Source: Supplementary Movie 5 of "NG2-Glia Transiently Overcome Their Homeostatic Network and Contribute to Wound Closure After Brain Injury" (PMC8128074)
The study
The authors make a small stab wound in the somatosensory cortex of living adult mice and image the same region repeatedly through a cranial window by two-photon microscopy, to follow individual NG2-glia (oligodendrocyte progenitors).

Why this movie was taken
It is a check on cell positions between imaging sessions. Mice are Sox10iCreERT2 x CAG-eGFP; after tamoxifen, oligodendrocyte-lineage cells (NG2-glia and mature oligodendrocytes) express GFP. Image stacks were computationally aligned using the blood vessels, then overlaid in one panel. Cell colours are time points, not different markers: green 0 days post-injury (dpi), blue 2 dpi, magenta 4 dpi; signals that overlap mix towards cyan or white. Red is Texas-Red dextran in blood vessels, from 0 dpi only. The first frame shows 0 dpi alone; the last shows all three. Projection of a 60 µm stack; field 370 x 370 µm. White arrows, where present, mark oligodendrocytes. The caption gives neither wound size nor wound position in this field.

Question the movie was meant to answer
Once tissue shifts are corrected, do labelled cells change position between time points, and does this differ between cells?

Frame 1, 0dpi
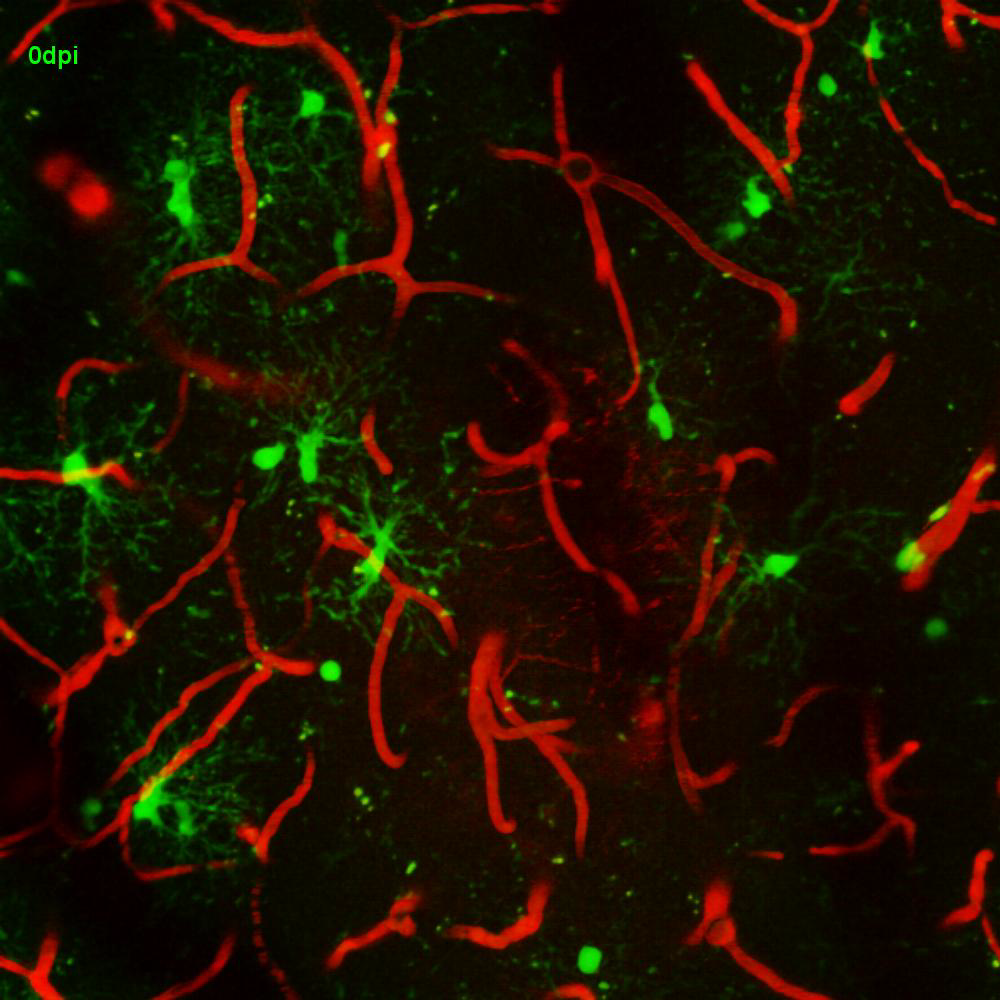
NG2-glia, the oligodendrocyte progenitors of the adult cortex, normally spread through the grey matter in a grid, each surveying its own territory with fine, motile processes. From other work, they respond to injury within days by hypertrophy, polarising toward the lesion, dividing or migrating, while mature oligodendrocytes stay largely in place, held by their myelin sheaths. This experiment asks which labelled cells shift position over four days, using blood vessels as fixed landmarks.

At 0 dpi, Sox10-driven recombination has left GFP in a scattered subset of the lineage. Several cells carry bushy, highly branched arbors typical of NG2-glia, and most of these still radiate in many directions, so widespread polarisation is not evident yet. Other cells have compact, rounded bodies with few visible processes and are probably oligodendrocytes, though shape alone does not settle this. Some cell bodies lie against capillaries, a common position for this lineage.

Most vessels are filled with dextran, but near the centre it also lies as faint streaks and haze outside clear vessel walls, in a zone with few GFP cells. This suggests vessel leakage and probably marks the stab wound or its edge. Vessel ends alone are weaker evidence, since capillaries also leave the imaged depth. One frame cannot show movement; it sets the starting positions.

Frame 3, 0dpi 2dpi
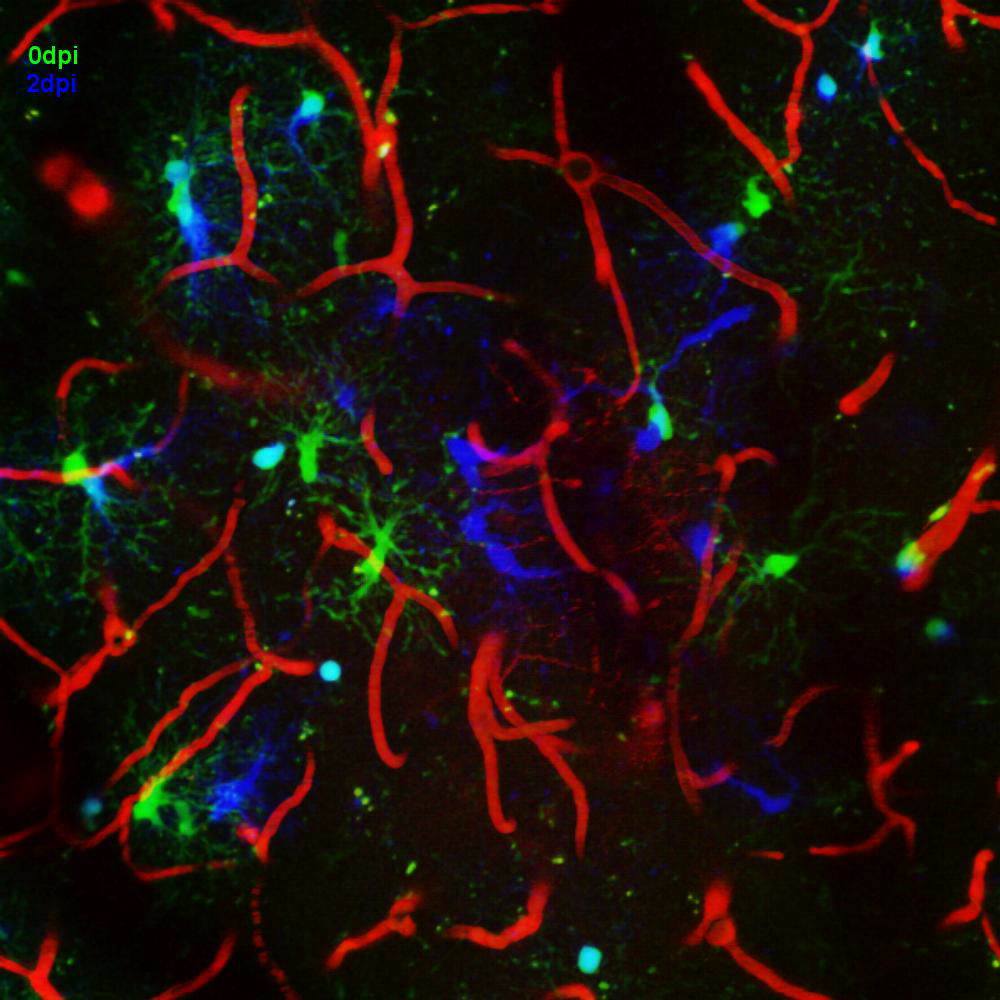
By 2 dpi, several NG2-glia have probably left their territories and converged on the leaky central zone, which strengthens its reading as the wound. The two bushy cells nearest one edge have no 2 dpi signal at their old somata, while three thick, elongated profiles now line that edge, roughly 37-58 µm away. A cell across the wound has probably shifted about 30 µm inward, and an outlying bushy cell about 29 µm toward the lesion. These pairings are inferred: two sessions cannot exclude death plus arrival from another depth. Arrival does seem to happen, since one bipolar soma now on the far side of the wound had no 0 dpi body within about 85 µm.

Other branched cells keep their somata nearly in place but extend stout processes, several toward the wound. One at the wound margin shifts only about 6 µm yet grows a long, hooked process along it, suggesting polarisation without full migration. Injury cues such as ATP or leaked plasma proteins, which activate NG2-glia in other work (PMC13576928), could drive this cytoskeletal remodelling.

Most compact, probable oligodendrocytes overlap within about 1 µm, even beside a vacated NG2-glial position. Bulk tissue shift or misalignment therefore cannot explain the displacements, which must be cell-specific.

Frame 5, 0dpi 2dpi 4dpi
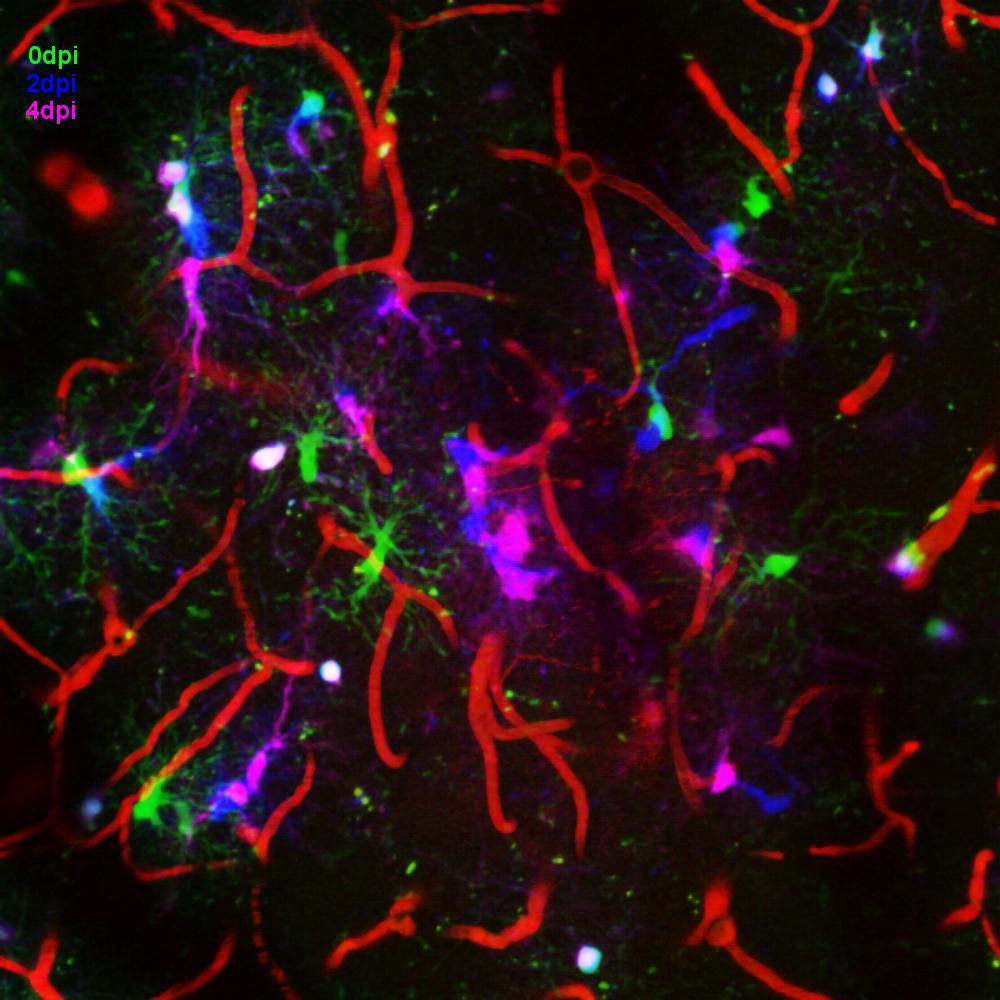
Between 2 and 4 dpi, NG2-glia at the wound edge probably shift from approach to settling in. The three profiles there have likely counterparts only about 10-15 µm away, displaced largely along the edge rather than deeper, against an inferred 37-58 µm before. Two of them now form a thicker mass with shorter processes, and the cell across the wound moves only about 4 µm. Wound contact or crowding may be slowing them.

More distant cells remain active. In one outlying territory, an elongated NG2-glial soma appears about 23 µm ahead of its 2 dpi position, behind thick leading processes, while a round body stands near its old site: a daughter left behind, or a cell previously hidden by it. The bipolar arrival beyond the wound is about 19 µm nearer. Another outlying cell now shows two adjacent bodies where one was seen at 2 dpi, with long processes running in opposite directions, one toward the lesion; division is possible but was not captured. A fourth has lost the stout process it had pointed inward, and its dim soma lies near its 0 dpi position, so polarisation may reverse.

At the wound margin, the cell with the hooked process and a separate elongated profile of 2 dpi have no 4 dpi match, through death, departure or depth change.

Most compact, probable oligodendrocytes still coincide across all three sessions, so movement is cell-specific, and individual NG2-glia differ in timing and extent.

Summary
NG2-glia patrol the grey matter with fine processes and can respond to injury by polarising, moving or dividing; mature oligodendrocytes are normally anchored by their myelin. At 0 dpi, bushy NG2-glia surrounded a cell-poor central zone with dextran outside vessels, probably the wound. By 2 dpi, two bushy cells were missing from their positions near its edge, and three thick profiles lined that edge, probably including those cells after moves of about 37-58 µm. One cell across the wound and one in an outlying territory probably moved about 30 µm, and a bipolar soma appeared where none had been. Other cells kept their somata but extended stout processes. By 4 dpi, cells at the edge had shifted only about 10-15 µm, largely along it, so approach had probably slowed, while some distant cells advanced about 20 µm and one withdrew its inward process. Most compact, probable oligodendrocytes held their positions throughout. Leaked blood factors or ATP may guide the response, but neither signal was measured.

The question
Yes, some labelled cells change position, and cells differ; the movie answers this clearly as a comparison, but only partly for individual tracks. Arrows in the closing frames mark seven oligodendrocytes: over four days six stay within about 3 µm, and the seventh, beside a large vessel, within about 5 µm. Displacements of 20 µm or more lie among them, and a uniform alignment error cannot produce both. Stationary branched cells suggest that NG2-glia differ too. However, two-day gaps leave pairings uncertain: one vacated edge cell could instead match a nearer profile about 27 µm away, outside the wound, and an apparent 18 µm move on the far side could be a dim neighbour that stayed within about 5 µm. Projection hides depth changes, vessels come only from 0 dpi, and the arrows rest on the authors' identification, with no marker separating the two cell types here.

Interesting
First, a soma may follow its leading process. One cell beyond the wound pointed a process inward at 2 dpi, and a 4 dpi soma lies at that process's former tip, about 19 µm on. A second outlying soma advanced about 23 µm in the direction of its thick processes. This suggests nuclear translocation, as in migrating neurons; moderate confidence. Hourly imaging with a nuclear label and myosin II inhibition would test it.

Second, the response may not always be inward or lasting. At the wound margin, the cell with a hooked process at 2 dpi vanishes by 4 dpi, while new profiles appear about 20-45 µm farther out; elsewhere an inward process is lost. Retreat, death or unrelated arrivals are possible; low confidence. Multicolour clonal labels, deeper stacks and a death reporter would separate them.

Third, one compact cell far from the wound overlaps at 0 and 2 dpi, but at 4 dpi two dim bodies lie about 9 and 12 µm away, one along its 2 dpi process. The authors' arrows leave it out, so it may be a progenitor that moved or divided; low to moderate confidence. NG2 and CC1 staining of the re-identified cell would tell.

